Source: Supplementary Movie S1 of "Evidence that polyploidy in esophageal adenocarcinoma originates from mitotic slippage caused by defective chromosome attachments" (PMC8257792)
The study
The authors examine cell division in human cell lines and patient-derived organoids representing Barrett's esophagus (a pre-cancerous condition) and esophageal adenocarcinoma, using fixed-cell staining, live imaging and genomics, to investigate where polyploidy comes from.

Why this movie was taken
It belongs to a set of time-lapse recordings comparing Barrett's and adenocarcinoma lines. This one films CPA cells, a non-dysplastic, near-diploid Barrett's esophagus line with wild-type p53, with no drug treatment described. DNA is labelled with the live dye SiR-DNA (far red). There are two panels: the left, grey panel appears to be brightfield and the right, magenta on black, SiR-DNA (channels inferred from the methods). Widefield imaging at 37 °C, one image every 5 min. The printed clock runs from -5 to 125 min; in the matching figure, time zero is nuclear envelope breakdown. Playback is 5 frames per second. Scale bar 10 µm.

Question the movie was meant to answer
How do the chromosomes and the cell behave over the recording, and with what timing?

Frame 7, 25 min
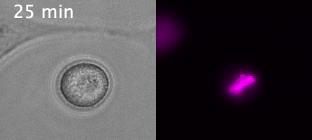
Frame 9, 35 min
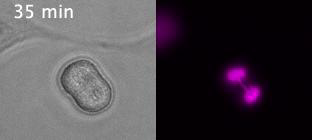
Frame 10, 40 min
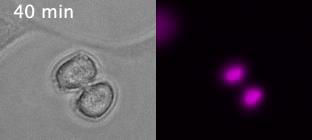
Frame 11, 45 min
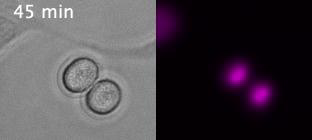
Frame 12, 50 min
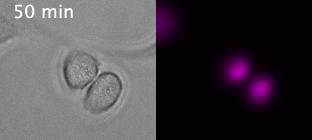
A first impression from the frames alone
A bulk-DNA thread joins the anaphase sets in one frame and cannot be detected 5 min later, as the furrow closes. At 35 min a thin SiR-DNA strand joins two masses about 6 µm apart. At 40 min it is gone, although the neck has closed to about 2 µm or less. Ultrafine bridges do not take up ordinary DNA dyes, so the strand is probably ordinary chromatin: a trailing arm, a lagging or stretched chromatid, a catenated arm or a dicentric bridge. Seeing it in an untreated, near-diploid, p53-wild-type Barrett's line is interesting because it may be a brief segregation fault inside an outwardly successful division. No furrow regression, binucleation or visible micronucleus follows through 125 min. The strand rests on one compressed frame, and trailing arms are common in normal anaphase.

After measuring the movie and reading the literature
A brief DNA strand in a "normal" division
In one filmed cell, shown as the example of faultless division, a thin DNA strand joins the two separating chromosome sets in one frame and is not detected five minutes later; what it is cannot be told from one frame, and trailing chromosome arms or the DNA dye itself could account for it.

What this strand is cannot be tested here: that needs faster imaging, a dye-free histone label and centromere and damage markers. What can be said rests on 1 CPA cell and 1 frame.

As this Barrett's cell divides, its two chromosome sets are joined at 35 min by a thin strand of stained DNA crossing the plane where the furrow is beginning. The strand is real in this file. The sets are 5.7 µm apart; the strand rises 33 grey levels above its flanks, whereas 104 other directions never exceed 14, and overlapping halos explain 57 of its 93 grey levels. Five minutes later the gap holds 49, about what halos predict. Blurring the earlier frame to match the later one leaves the strand visible, so a modest focus change does not explain its loss. Against full disappearance, a small on-axis excess remains, about 1.8 SD above other directions, so a faint remnant or a strand shifted in depth is not excluded. The daughters carry near-equal DNA signal at first, drifting to 0.94 late, and no separate DNA body is seen, but a small one could hide in the blur.

The one other movie with a completed anaphase, a FLO cancer cell, shows a comparable strand at 85 min that no longer crosses the gap at 90 min, though stubs remain. The authors arrow that strand as lagging chromatin, while this CPA cell is their example of division "without problems", printed unmarked in Fig. 2A. They already report lagging chromatin in a small share of 30 filmed CPA cells, about 9% by eye. The class of event is therefore known even in this line; only its presence in the exemplar goes unremarked.

The first reader's list of causes is reasonable, but a "segregation fault" is not shown. The simplest reading, inferred, is that long arms trailed or were briefly entangled and then drew in. The reader missed a rival, the dye. The cells had 0.5 µM SiR-DNA, and with red light this dye causes anaphase bridges in four human lines, in 55-88% of cells at this dose with 1-min imaging and 12-14% at 100 nM with 5-min imaging. Those bridges are massive and block elongation, so the dye is possible but not favoured. Fixed CPA cells showed no lagging, weak support, since few were in anaphase.

Brief anaphase faults in diploid cells are known: 18% of control cells have a lagging kinetochore, and most are corrected. This adds one small example and a caution about scoring at 5-min intervals.

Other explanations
1. Entanglement caused by SiR-DNA plus red light, about 20%. For: 0.5 µM SiR-DNA, 20 min incubation, 20 ms Cy5 every 5 min. PMC10509460 finds severe bridges in about 55-88% of cells at 500 nM for 30 min with 1-min imaging, 12-14% at 100 nM with 5-min imaging, none without 640 nm light. CPA had no lagging in fixed, dye-free cells but about 9% in live dyed cells, though few fixed cells were in anaphase. Against: those bridges are massive, join nearly all chromatids and block elongation; this is a single strand in a prompt division. Test needed and not possible here: dyed against undyed CPA.
2. A true fault such as a merotelic lagging chromatid, dicentric or under-replicated bridge, about 15%. For: the paper sorts a comparable FLO strand as lagging chromatin. Against: no detected persistence and no furrow failure; a dicentric would usually persist longer (established knowledge). Micronuclei are not excluded.
3. Compression, halo overlap or saturation, under 5%. Against: halo prediction, off-axis controls, no clipping.
4. Strand persists but left focus or thinned at 40 min, about 20%, not exclusive of the above. Matched blur does not erase it; a depth shift of the strand alone is not testable.

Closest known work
Nearest: PMC8257792 (source, opened): lagging chromatin in CPA and FLO. Left as new: only that its exemplar of a normal CPA division (1 cell) carries an unmarked strand.
PMC10509460 (opened): SiR-DNA with red light produces anaphase bridges in RPE-1, U2OS, DLD-1 and HeLa. Same dye and dose range; far more severe bridges, fewer with 5-min imaging.
PMC8629432 (opened): 18% of control (DMSO) diploid human cells have at least one lazy kinetochore in anaphase, and most lazy kinetochores are corrected rapidly. Same idea; it tracks kinetochores, not arm strands.
PMC5569077 (opened): fly neuroblasts clear trailing chromatids from the cleavage site by elongating. Same geometry; different organism, cells with trailing chromatid arms compared with normal-length arms.
PMC5962532 (abstract in a check, not opened): SiR-Hoechst induces DNA-damage responses below 1 µM.
PMC7276528 (abstract in a check, not opened): topoisomerase IIα and ultrafine anaphase bridges.

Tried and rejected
Halo overlap as the cause (57 predicted against 93 measured; rejected, though the prediction runs high in later frames). Compression texture (104 off-axis directions, maximum 13.6 against 33; rejected). Modest refocus as the reason for loss (matched blur leaves it visible; rejected). Clipping in frame 9 (243 maximum; rejected). Search for a separate DNA body after division (none apart from the nuclei, but detection power untested). S3 and S4 as controls (no clean anaphase). Two-Gaussian fits after frame 9 hit bounds or wander and were not used as detections.

